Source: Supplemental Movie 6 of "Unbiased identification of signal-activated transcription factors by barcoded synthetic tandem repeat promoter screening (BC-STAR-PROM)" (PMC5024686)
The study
The authors developed a pooled, barcoded promoter screen to find transcription factors that respond to a signal, and tested it with drugs that disturb actin and tubulin. They then filmed single living cells to follow the activity of one factor, SRF, whose coactivators MRTF-A and MRTF-B are held by unpolymerised actin.

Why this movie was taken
It is the MRTF knockdown condition; a companion movie shows cells given a non-targeting siRNA. The cells are 41-3T3, a mouse NIH3T3 line with one copy of a destabilised luciferase gene driven by repeated SRF-binding sites. They received siRNA against MRTF-A and MRTF-B 48 h earlier and were seeded at low density (100,000 cells per dish) in medium with 20% serum. Grey is bright field; red is luciferase bioluminescence, reporting SRF-dependent promoter activity. 20X objective, one frame every 15 min for about 78 h, starting about 1 h after seeding. No scale bar or clock is known.

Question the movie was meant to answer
In cells depleted of MRTF-A and MRTF-B, when and in how many cells does the SRF reporter give light, both early after plating in fresh serum and later as the cells grow?

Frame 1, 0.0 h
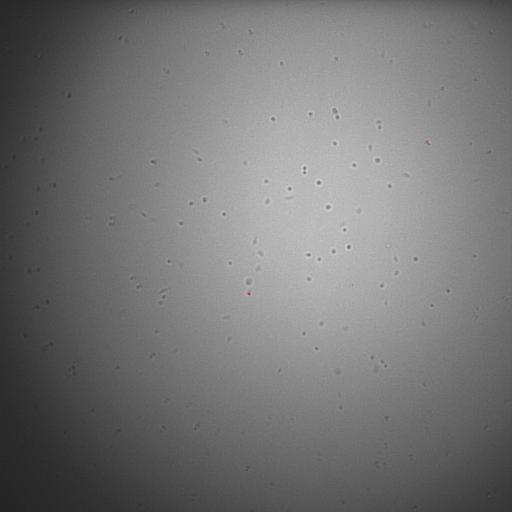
These mouse fibroblasts carry a light-producing readout of SRF, a transcription factor that drives many cytoskeletal genes. In work on other fibroblasts, unpolymerised actin binds MRTF-A and MRTF-B and keeps them from activating SRF. Serum and adhesion signal through Rho to polymerise actin, which frees the MRTFs to enter the nucleus and join SRF. Newly made actin then helps shut the loop down. Because the luciferase is destabilised, its light should follow recent promoter activity rather than accumulate. Here siRNA has depleted both MRTFs, so the test is whether fresh serum and spreading, and later growth, can still fire the reporter. Any light could come from residual MRTF, cells that escaped the siRNA, or MRTF-independent SRF activity.

About an hour after seeding, the cells are sparse and most are still small, round and refractile, singly or in close pairs. A few are already elongated, so attachment and spreading have probably only begun. Nearly all are dark; only about two tiny luciferase spots stand out, and single-frame spots this small could be detector noise. This darkness does not yet show that the knockdown works, since luciferase needs time to be transcribed and translated after stimulation.

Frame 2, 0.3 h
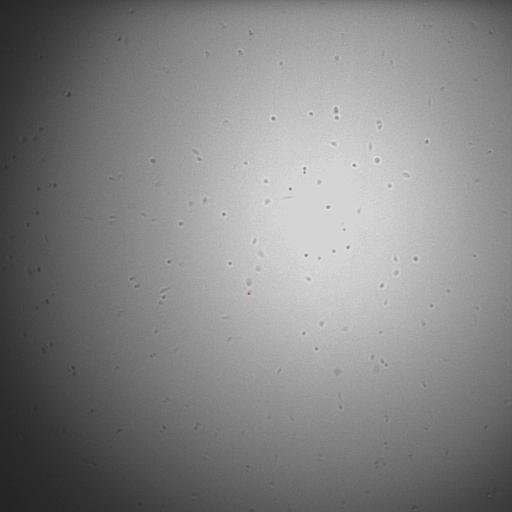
The cells are still settling and beginning to spread, and almost none shows SRF reporter output. Over these 15 minutes a few compact, round cells turn paler or slightly elongated, including one above the centre of the field and a neighbouring pair to the left of centre. This fits integrin-based adhesion and actin-driven flattening, although the brighter illumination, saturated at the centre, also lowers contrast there. Most other cells remain round.

One of the two luciferase spots recurs on the same small, round cell, more weakly, so detector noise is now an unlikely explanation for that one. It may be luciferase made before or during replating, or early SRF activity in a cell with residual MRTF. The other spot is gone, though a dark, round cell remains at its site, so that signal is still uncertain. The widespread darkness is still too early to credit to the knockdown.

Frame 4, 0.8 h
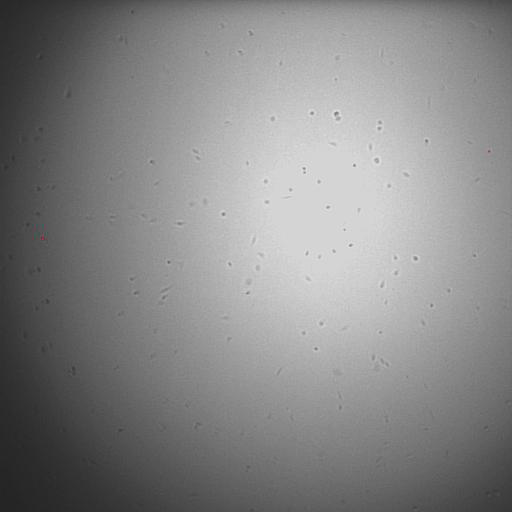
Attachment is giving way to spreading: several cells that were round are now stretched. One to the left of centre has become a spindle, one near the upper left has elongated, and one just above the centre has turned paler and flatter. Integrin adhesions and actin assembly probably drive this, so these cells can still change shape with their MRTFs depleted. Many others remain round, so spreading is not synchronous.

SRF reporter output stays rare and patchy. The cell that glowed earlier, below the centre, kept its spot until about 0.5 h and is now dark while it begins to elongate. That could be decay of destabilised luciferase, or a weak signal slipping below detection. A weak signal near the left edge appears in two successive frames, so it is probably real, perhaps from a cell with residual MRTF. A new spot on a small cell near the right edge has been seen only once. The early reporter response may still be developing, so the general darkness remains inconclusive without the control.

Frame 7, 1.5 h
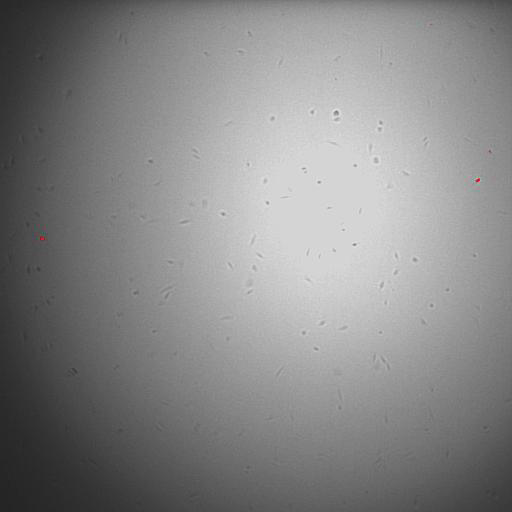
One spread cell has now clearly switched on the SRF reporter. The elongated fibroblast near the right edge was dark at 0.8 h, began to glow at 1.0 h and brightened through 1.5 h, about 2.5 h after seeding. A rise over successive frames means new luciferase is outpacing its decay, so this is probably serum- or adhesion-triggered SRF activity rather than carry-over. The cell may have kept enough MRTF or escaped the siRNA; MRTF-independent SRF activity is also possible.

The small cell just above it glows in every frame, so its earlier single-frame spot was real, and the left-edge signal persists and strengthens. A faint spot near the top has appeared only once.

Meanwhile spreading continues, with more round cells becoming spindles, almost all dark. Elongation alone therefore does not ensure detectable reporter output. To the right of the centre, one round body resolves into two parallel slender cells, probably a division, though a clumped pair separating is possible.

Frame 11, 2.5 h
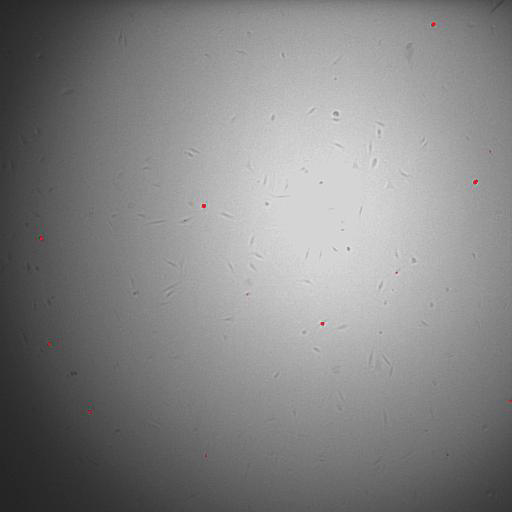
The early SRF response is now recruiting more cells, though they remain a small minority. Luciferase-positive sites rise from four to about a dozen by 2.5 h, about 3.5 h after seeding. The faint cell near the top is confirmed, brightening frame by frame. Cells left of centre and below centre were dark at 1.8 h, appear at 2.0 h and strengthen, so new luciferase is outpacing decay. Weaker lower-left and right-edge signals persist, but two spots near the centre appear only at 2.5 h. This staggered onset fits residual MRTF differing between cells, with serum and adhesion as probable triggers; MRTF-independent SRF activity remains possible.

Many neighbours have become spindles or flattened triangles without lighting, while the bright left-of-centre cell is compact, so reporter output does not simply track spreading. Shape change is also reversible: one dark cell at the edge of the central glare elongates by 2.0 h, then rounds again, perhaps by retraction or early mitosis.

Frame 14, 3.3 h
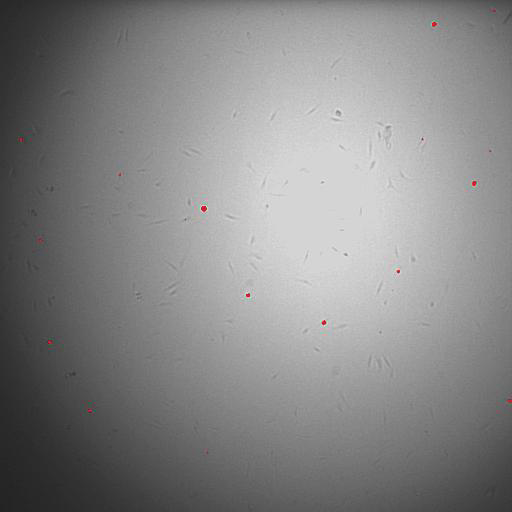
The SRF response is still spreading slowly through a minority of cells and now also differs in strength between them. Luciferase-positive sites rise from about twelve to about sixteen, in a field where most visible fibroblasts are dark. Three sites, near the left edge, in the upper left and right of the central glare, appear at 3.0 h and persist; one at the top right is seen only at 3.3 h. The site right of the glare lies on one of the two slender cells that probably divided at 1.5 h, and only that one lights.

The two spots near the centre first seen at 2.5 h are confirmed, brightening as synthesis outpaces decay. The left-of-centre cell stays the most prominent, whereas the early responder near the right edge and the cell near the top change little, perhaps near a balance between synthesis and decay, though a saturated display could hide gains. Shut-off has also begun: the first left-edge responder falls to about a quarter of its 2.5 h light by 3.3 h, probably because its promoter activity has dropped and destabilised luciferase decays.

Several compact cells above and below the glare stretch into spindles without lighting, so MRTF-depleted populations keep spreading. Uneven residual MRTF remains a plausible explanation for who responds.

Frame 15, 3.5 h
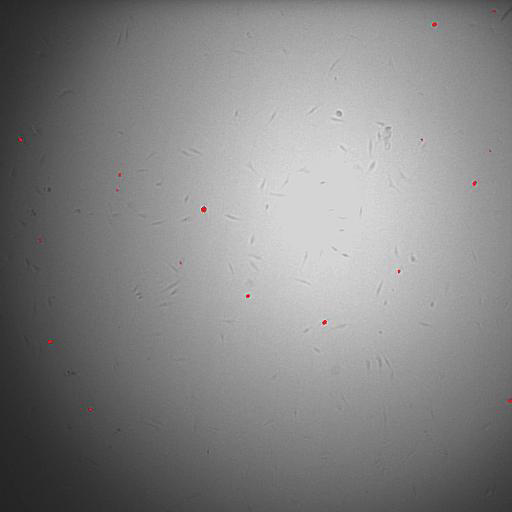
The early SRF response is now nearly level in number: about seventeen luciferase-positive sites, against sixteen at 3.3 h, because gains and losses almost cancel. Two weak spots appear on previously dark cells, one just below the faint upper-left responder and one on a spindle left of centre; each has been seen once. A weak spot low in the field is lost while a small dark cell remains there, suggesting output close to the detection limit rather than cell loss. The top-right signal recurs, so it is probably real.

The left-edge cell strengthens, but the most prominent cells change little. Synthesis and decay may be approaching balance in them, although one interval and a possibly saturated display cannot establish a plateau.

Spreading continues without detectable reporter output: at the lower edge of the central glare, a compact dark cell stretches out, and two small cells higher up lengthen slightly. Most fibroblasts stay dark, consistent with effective knockdown, but the control is needed to attribute this to MRTF loss.

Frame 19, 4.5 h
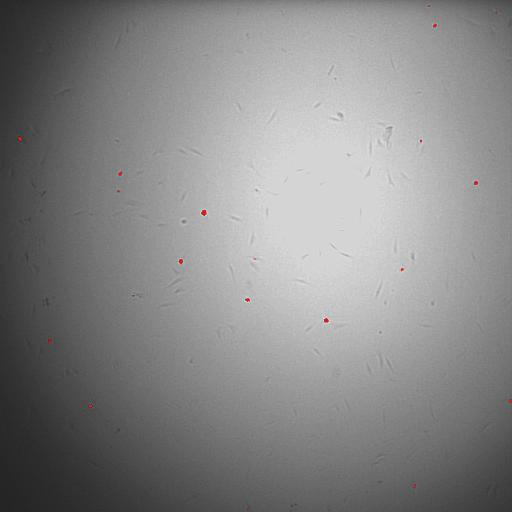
The SRF response is now turning over more than expanding: luciferase-positive sites go from about seventeen to about eighteen, but the membership changes. The left-of-centre spindle first seen weakly at 3.5 h strengthens until about 4.0 h, then holds. Its neighbour below the upper-left responder recurs, so both are real. New weak sites persist near the top edge and, more faintly, low in the field.

Meanwhile the small cell above the early right-edge responder, one of the first to glow, drops below detection by about 4.3 h, as does a weak site near the left edge. Destabilised luciferase would fade this way if promoter activity fell, perhaps through actin feedback on residual MRTF. The brightest cells change little, supporting near balance.

A spindle left of the glare rounds by 3.8 h and glows faintly only at 4.3 h; another dark cell beside the brightest responder rounds by 4.5 h. Retraction or early mitosis could explain either. Most fibroblasts remain spread and dark.

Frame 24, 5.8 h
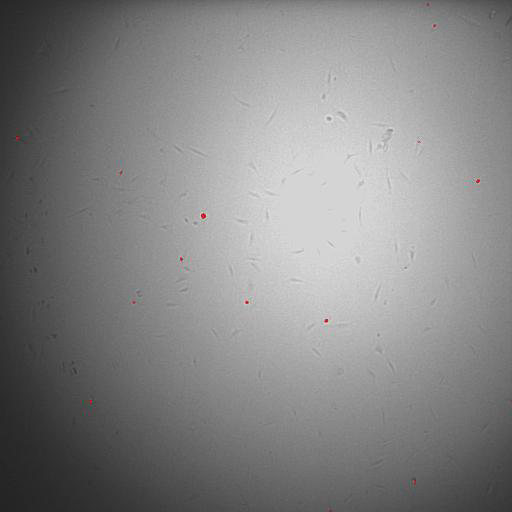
The early SRF response is now waning: luciferase-positive sites fall from about eighteen to about fifteen. The spindle below the upper-left responder goes dark by 5.3 h. The weak cell left of the glare's lower edge is lost by about 5.0 h, and the responder to the right of the glare by 5.8 h, with a dark cell body still at its site. Several survivors weaken, including the left-of-centre spindle and the upper-left cell. With destabilised luciferase, this suggests promoter activity has dropped below the rate of decay, probably through actin feedback or fading stimulation. The brightest cell holds, a weak site farther left, flickering since about 4.0 h, persists, and a faint one appears at the bottom edge, so shut-off is asynchronous.

The dark cell beside the brightest responder, rounded at 4.5 h, resolves into two bodies from 5.0 h that then separate, so its rounding was probably mitosis, without detectable reporter output. Two cells around the glare round up, at 5.5 h and 5.8 h, but whether they divide is not yet clear.

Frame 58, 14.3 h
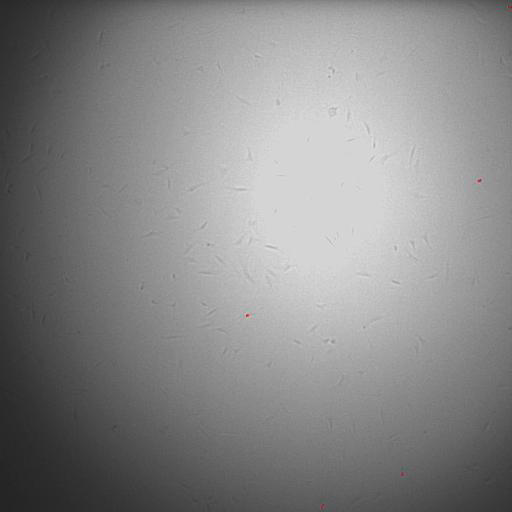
The early SRF response has largely shut off: luciferase-positive sites fall from about fifteen to five, and most had gone dark by 11.1 h, while many spread fibroblasts remain. Loss of promoter activity therefore explains the fall better than widespread cell loss. The longest responders fluctuate before they stop. The brightest one, left of centre, dims to near detection at about 7.5 h while it migrates, re-brightens by 9.3 h and holds until about 12 h, which suggests renewed luciferase synthesis. Its light then drops steeply from 13.1 h and is gone by 14.3 h, with a dark body still there. The right-edge responder still glows, though more weakly, so its promoter is probably still being renewed by residual MRTF or an MRTF-independent input.

New cells also join late. At least four sites low in the field light for about one to three hours each between 7 and 12 h, and a cell below centre lights clearly by 13.6 h and persists. This last could be the earlier responder there re-firing or a different cell.

Dark cells keep cycling. A compact cell upper right of the glare gives way to two slender cells by about 12.3 h, and another below the glare becomes a close pair by 13.6 h, both probably divisions without detectable reporter output.

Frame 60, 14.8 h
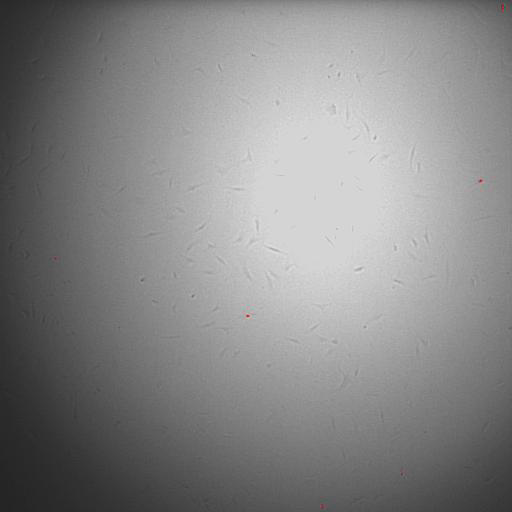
The SRF reporter is now in a low, nearly steady state: the same five luciferase-positive sites persist and a sixth, weak one appears near the left edge. That site carries a small dark body at 14.6 h but is clearly luminous only at 14.8 h, so it needs to recur before it counts as activation. The right-edge cell and the cell below centre hold roughly constant, so synthesis probably still matches decay there. The top-right cell nearly drops out at 14.6 h and returns slightly inward; this looks like weak output near detection in a migrating cell rather than shut-off and re-firing.

The dark cells remain mechanically active. Spindles at the lower and upper-right margins of the glare shorten into compact bodies, as do one left of the below-centre responder and another lower in the field, through either retraction or early mitosis. In the close pair below the glare, one partner elongates away from its compact neighbour, supporting the earlier reading of a division.

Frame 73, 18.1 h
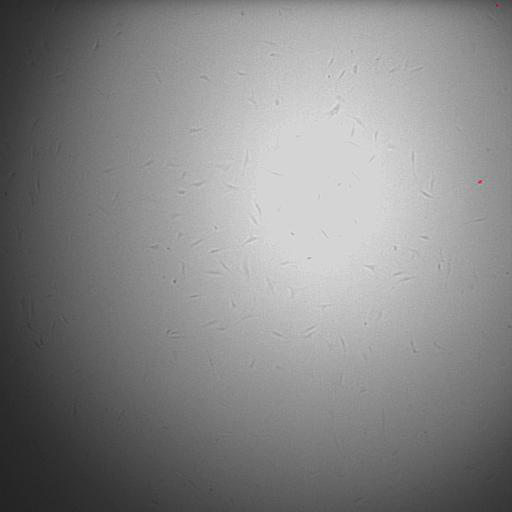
SRF output has shut off in most of the remaining responders: luciferase-positive sites fall from six to two. The below-centre cell is weak by 15.3 h and dark by 15.9 h, with a pale, elongated body still near its site. Promoter activity there has probably dropped and the destabilised luciferase decayed below detection. The lower-right signal is gone by 15.3 h and the bottom-edge one fades more slowly. The top-right cell does the opposite at first: it brightens to a peak at about 16.1 h, a late rise in output, then fades to weak by 17.4 h. The left-edge site seen at 14.8 h does not recur, so it was not an established activation. A faint signal above and right of the glare, seen at about 15.9 to 16.6 h, is then lost. Only the right-edge cell still glows steadily.

Proliferation continues without detectable reporter light. At the glare's lower-left margin, a dark spindle rounds by 15.3 h, becomes two bodies by 16.6 h and these separate by 18.1 h, clear evidence of division. These MRTF-depleted cells can evidently cycle with little SRF output, though residual MRTF is not excluded.

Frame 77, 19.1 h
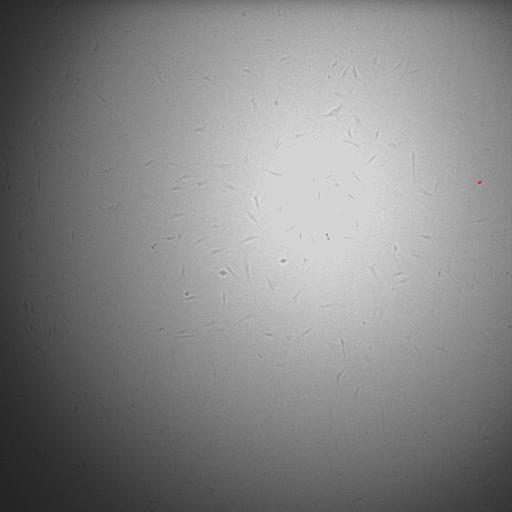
The SRF response is now down to a single detectable cell while its dark neighbours divide. The weak top-right signal fades through 18.4 h and is gone by 18.6 h, probably as destabilised luciferase decays after promoter activity falls, although a weak source could also slip below detection or move out of the field. The right-edge cell dips around 18.6 h but still glows at 19.1 h. Such persistence implies continued luciferase synthesis, from residual MRTF or an MRTF-independent input.

A dark spindle at the glare's lower margin is round by 18.4 h and becomes two bodies by 18.9 h, showing mitotic rounding and division within about 45 minutes. Left of the glare, another dark cell rounds by 18.6 h and forms a close pair by 19.1 h, probably a second division. Two more cells below and left of the glare become compact with bright rims, perhaps entering mitosis. The machinery that rounds and cleaves these cells therefore works without detectable SRF reporter output.

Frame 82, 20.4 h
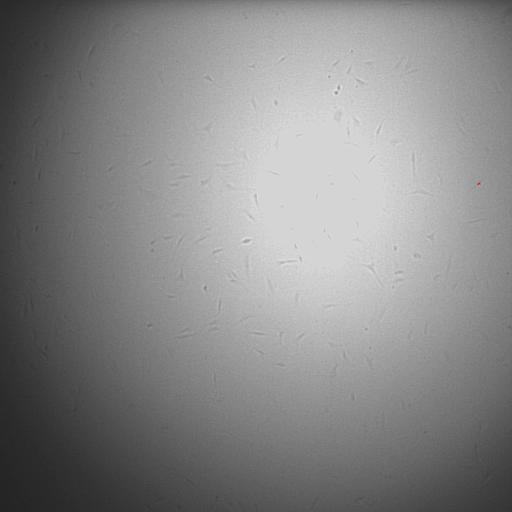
The dark, MRTF-depleted cells are completing divisions and respreading, while SRF reporter output remains confined to one cell. The two compact cells below and left of the glare were indeed in mitosis: the nearer one is already a pair at 19.4 h and the other by 19.6 h. By 19.9 h the nearer pair includes a long spindle beside a smaller partner, and the other pair has become slender. Daughters at the glare's lower margin also separate and thin. Adhesion and cytoskeletal reassembly after division therefore proceed within about half an hour without detectable reporter light, although residual MRTF is not excluded.

Above the glare, a dark cell gives way to two compact bodies by 20.4 h, probably another division. A spindle at the lower-left margin rounds with a bright rim, perhaps entering mitosis.

The right-edge cell still glows, somewhat more weakly from 19.9 h. That could mean falling promoter activity, but the change resembles its earlier brief dip, so shut-off is not established.

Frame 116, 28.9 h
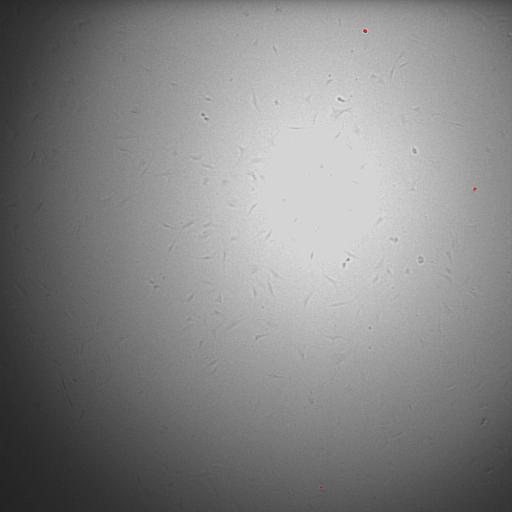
A new SRF activation has begun after a nearly silent gap, while dark neighbours keep dividing. The right-edge cell, the last early responder, is lost at about 22 h, roughly 21 h after it first lit, and no clear responder is visible from then until about 25.4 h. A cell near the top margin is then faint at 25.4 h, bright by 25.9 h and still bright at 28.9 h, which implies sustained luciferase synthesis well after the early response closed. The right-edge signal returns weakly by 26.4 h and persists from 26.9 h close to its old site, where a compact dark body stayed in between, so probably the same cell or a descendant re-fires. Residual or recovering MRTF, or an MRTF-independent input, could drive both. A weak spot near the bottom edge has been seen only once.

Four dark cells divide in close succession. Those left of and above the glare are round at 27.7 h and paired by 28.2 h; one at its lower margin and one upper left are paired by 28.9 h. Mitosis thus still proceeds without detectable reporter light.

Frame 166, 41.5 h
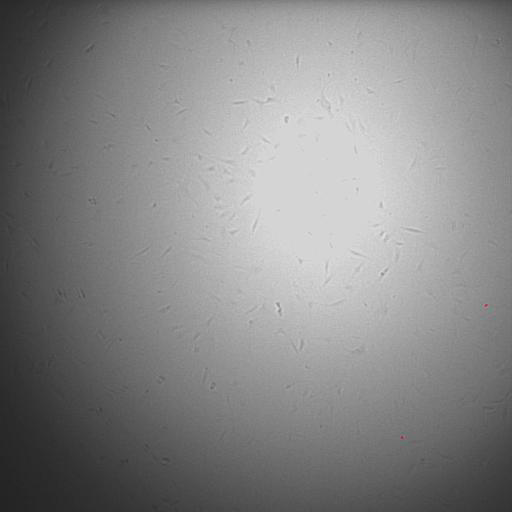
SRF output is still rare, but it includes hours-long activity in single cells while the dark, MRTF-depleted population keeps dividing. The right-edge responder brightens to about 29.9 h, stays strong until 33.2 h and is nearly gone by 34 h, about seven hours of continuous output. The top-margin cell weakens from about 30.4 h and is mostly lost by 32.2 h; faint flashes recur near its site at 37.0 to 38.7 h. Two weak cells near the left edge glow only at about 30 to 33 h. A cell near the right edge, well below the old responder there, then lights at 39.0 h, peaks at 40.0 h, falls to about a third by 41.0 h and is still weakly lit at 41.5 h. This is what one burst of promoter activity followed by decay of destabilised luciferase would give, from residual or recovering MRTF or an MRTF-independent input. A lower-right spot has appeared only at 41.5 h.

Two dark cells left of the glare round and become pairs by 39.5 and 39.8 h. Two more within it are paired by 40.0 h, and one below it, round at 40.8 h, by 41.5 h. Cycling therefore continues without detectable reporter light.

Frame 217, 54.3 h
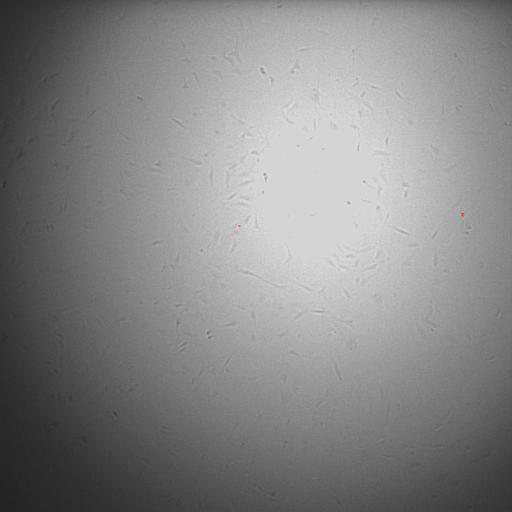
SRF reporter output is rare but recurs in several separate cells, and it now includes a dividing one. Far left and lower left of the glare, four cells light one after another: at about 43 to 47 h, 43.5 to 49.8 h, 46.3 to about 50 h and 48.1 to 52.1 h. The longest glows for six hours, so sustained late activation occurs, probably through residual or recovering MRTF or an MRTF-independent input. The right-edge burst cell of 41.5 h is dark by 44 h.

Just left of the glare, a cell brightens from 49.3 to 50.8 h and is dark when stretched at 51.1 h. Probably the same cell rounds at 51.3 h, glows through 52.6 h and is dark again when stretched at 53.1 h. It contracts by 53.3 h and becomes two weakly glowing bodies by 53.8 h, which separate and fade by 54.3 h: a division. Light vanishes and returns within one or two frames, which is fast for decay and resynthesis, so compaction probably concentrates weak light into a detectable spot.

Rounding alone is insufficient. The dark neighbour touching the first glow is paired at 51.1 h, and a cell right of the glare rounds at 52.1 h, is paired by 52.6 h and respreads by 53.1 h, both without light. A right-edge spot beside a dark pair is clear only at 54.3 h.

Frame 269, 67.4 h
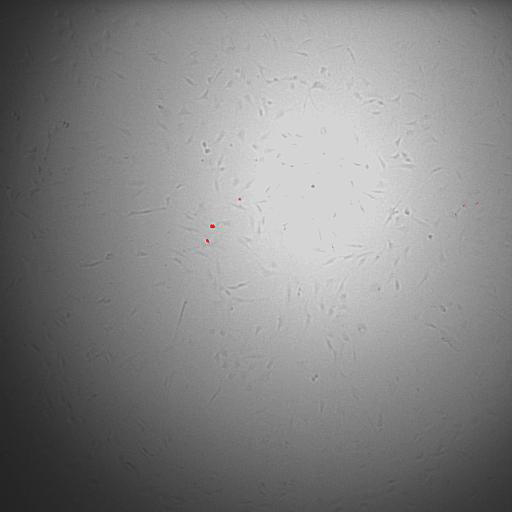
SRF reporter output reaches its highest late level, about six sites at 63 to 65 h, still a tiny minority and tied to two neighbourhoods. Left of the glare, the two glowing daughters dim by 54.6 h, then one brightens again from 54.8 h and is lit, with dips, for most of the next ten hours. This looks like promoter activity renewed after division, perhaps from residual or recovering MRTF or an MRTF-independent input. An adjacent cell joins it by about 63.7 h. Both drop out at 65.7 h and brighten strongly from 66.4 h; the lower one is compact by 66.9 h, which may concentrate its light. A third compact cell nearer the glare glows weakly from 66.9 h.

Near the right edge, the spot of 54.3 h persists, with gaps, to about 61 h and then stays weak. A compact cell beside it lights from 61.4 h, is the brightest in the field until 65.7 h and is nearly dark at 66.2 h. It then rounds, apart from a brief glow at 66.4 h, and is two bodies by 66.9 h, one faintly lit. Its light therefore fell just before division. Cells at the left edge (60.6 to 64 h) and lower right (57.9 to 59.4 h) light and fade.

Most of the more crowded population stays dark and keeps dividing: two round cells within the glare are paired by 65.7 and 66.2 h, and one upper left of it by 67.2 h, without light.

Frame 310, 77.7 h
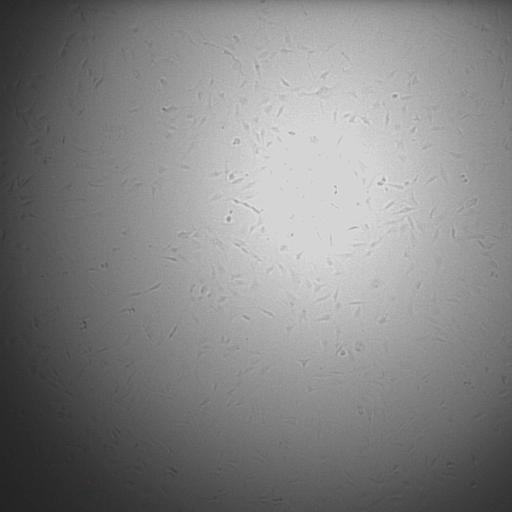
The SRF reporter has gone silent again, leaving no detectable responder while the larger, MRTF-depleted population keeps dividing. The two bright neighbours left of the glare peak at about 68 to 69 h and then fade slowly; the upper is mostly lost by 72 h, while the lower stays lit to about 73.7 h, flickers and is last seen at about 76.2 h. Destabilised luciferase would fade this way as promoter activity fell, probably through actin feedback or loss of an MRTF-independent input. A third cell just below them glows only at 71.2 to 73.0 h, a lower-left cell flashes at 68.7 to 69.2 h, and a weak right-edge site lasts from 73.5 to 75.2 h. The final silence cannot be credited to MRTF loss: in the companion control, lit cells also become scarce by 74 to 78 h, so rising density or exhaustion of the serum response may quiet SRF in both.

Dark cells complete the cycle quickly. One at the glare's lower left is round at 77.0 h, paired by 77.2 h and stretched by 77.7 h; another within it is paired by 77.2 h. A compact cell upper left of the glare instead stays unspread for over three hours, perhaps stalled or dying.

